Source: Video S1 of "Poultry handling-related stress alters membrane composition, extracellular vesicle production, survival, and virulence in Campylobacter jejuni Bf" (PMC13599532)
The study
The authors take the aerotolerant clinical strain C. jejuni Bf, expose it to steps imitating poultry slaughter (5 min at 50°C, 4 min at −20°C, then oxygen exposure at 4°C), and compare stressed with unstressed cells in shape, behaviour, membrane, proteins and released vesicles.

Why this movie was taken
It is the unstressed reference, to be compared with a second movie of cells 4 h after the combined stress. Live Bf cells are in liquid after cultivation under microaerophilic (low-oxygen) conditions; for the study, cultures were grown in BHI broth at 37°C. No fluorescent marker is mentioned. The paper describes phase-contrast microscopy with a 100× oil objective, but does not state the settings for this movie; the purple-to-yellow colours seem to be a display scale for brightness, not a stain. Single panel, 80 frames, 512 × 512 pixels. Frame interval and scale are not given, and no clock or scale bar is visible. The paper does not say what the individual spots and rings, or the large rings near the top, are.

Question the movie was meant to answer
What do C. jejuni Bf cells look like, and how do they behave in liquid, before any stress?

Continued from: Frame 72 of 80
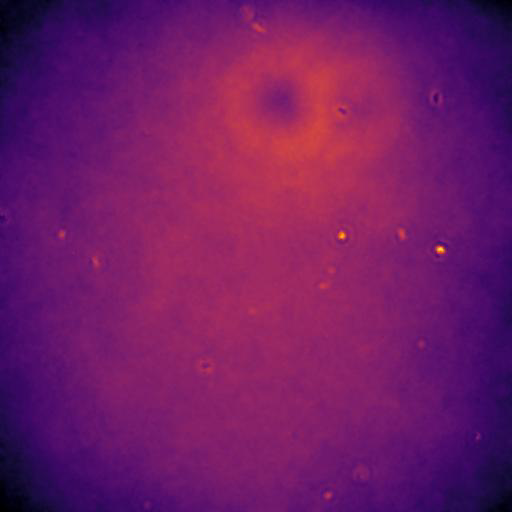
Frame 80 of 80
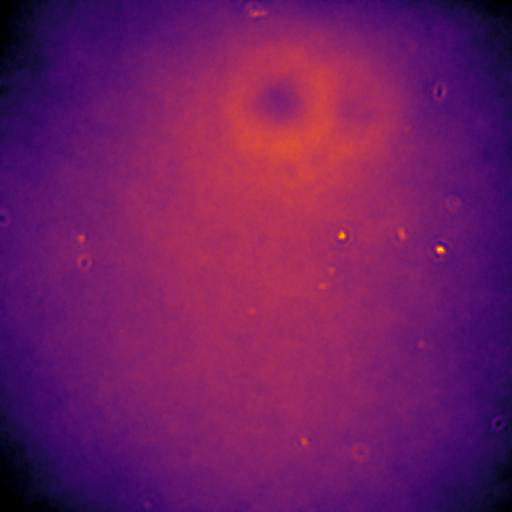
The unstressed Bf population ends as it began, with jostling cells alongside fast-changing visitors. The oblique visitor I thought was swimming at frame 72 is gone one frame later, so its run cannot be confirmed. Bright, elongated bodies lie over the large rings' left side in frame 73 and progressively further left in frames 74 and 75, lengthwise along the line between them, so one swimmer is possible. Right of the large rings, a ring is present in every frame from 76 to 79, shifting about two body lengths each time and changing direction. These steps exceed those of the jostlers, so one motile but frequently turning cell is plausible. A ring in frame 80 lies six to seven body lengths away and may be another cell.

The left-hand jostlers converge until they touch or overlap in projection at frame 78, then separate by frame 80, so lasting adhesion remains unsupported. One bottom-edge cell rises three to four body lengths, mostly after frame 76, against about one for its neighbour; slow swimming is possible.

The right-hand cell changes from upright slit to dark-centred spot and back, favouring rotation over coccoid conversion. This baseline therefore shows mostly dispersed, probably elongated cells, some likely motile; helical turns and flagella stay unresolved.

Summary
In other work, *C. jejuni* swims with polar flagella whose motors run on the proton gradient that respiration maintains. Here the sparse suspended population shows two behaviours. About nine candidate cells jostle and can be followed for much or all of the movie, typically moving less than half a body length per frame and rarely more than one. Neighbours approach and part without lasting attachment, as the left-hand pair does in frames 25–49 and 77–80. Other bodies come and go within one or a few frames, about two per frame on average and four or five in frames 53–58 and 63–65. The best swimmer candidates travel four to nine body lengths per frame: a nearly straight run across the field in frames 12–15, a path with a probable reversal in frames 54–58, and a curving run in frames 63–67.

Jostlers also alternate between rings, spots and streaks, as tilting short rods or helices would. About nine other objects never move. Measured against them, every long-tracked jostler ends higher than it began, by about one to eight body lengths, while neighbouring cells' individual steps are essentially uncorrelated. Slow upward drift therefore probably underlies independent Brownian motion. It is hidden by random steps in most short intervals and is far too slow to explain the visitors.

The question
The movie answers this partly. Unstressed Bf cells appear mostly as small, separate, probably elongated bodies without obvious large clumps (frames 1, 13, 49 and 80). Frames 4, 13 and 59–61 and the right-hand cell in frame 80 support elongation; sharply focused visitors in frames 54–58 look about twice as long as wide. Helical turns and flagella are not resolved, and some coccoid cells cannot be excluded. Suspended cells tumble and diffuse, and a subset probably swims; frames 12–15, 54–58 and 63–67 show this best. Speed and the motile fraction cannot be measured without a scale, frame interval or secure tracks. This movie alone shows no stress effect. In the companion movie of cells 4 h after stress, short-lived visitors are roughly ten times rarer per frame, about 0.2 against 2. This fits visitors being motile cells, although focal depth, cell density or frame interval may differ.

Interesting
1. Slow and fast cells coexist without stress. The jostlers may have idle motors or lack working flagella; non-motile variants, some still flagellated, arise spontaneously in *C. jejuni* (PMC3928116). I am fairly confident of the two behaviours, because jostlers stay in focus for tens of frames while similar-looking visitors usually vanish after one. The cause is a guess. High-speed tracking with flagellar staining, compared with paralysed mutants and killed cells, would test it.

2. Probable swimmers show different paths: a steady run in frames 12–15, and in frames 55–58 a move right, slightly back, then down and right. The second could be a reversal as the polar flagella switch which one is wrapped (PMC7332011). Confidence that some visitors make directed runs is moderate, since smooth chains of positions occur far more often than by chance; confidence in the reversal is low to moderate. Faster imaging with labelled flagella would decide.

3. Single cells switch between round and elongated views within a few frames, notably the right-hand cell (frames 11, 25, 61–64 and 80). Counting shapes from single frames could therefore overestimate coccoid cells, which matters for the stress comparison. I am fairly confident that orientation contributes, though focus does too. Fast z-stacks, or fixed cells lying flat with a membrane stain, would measure the error.

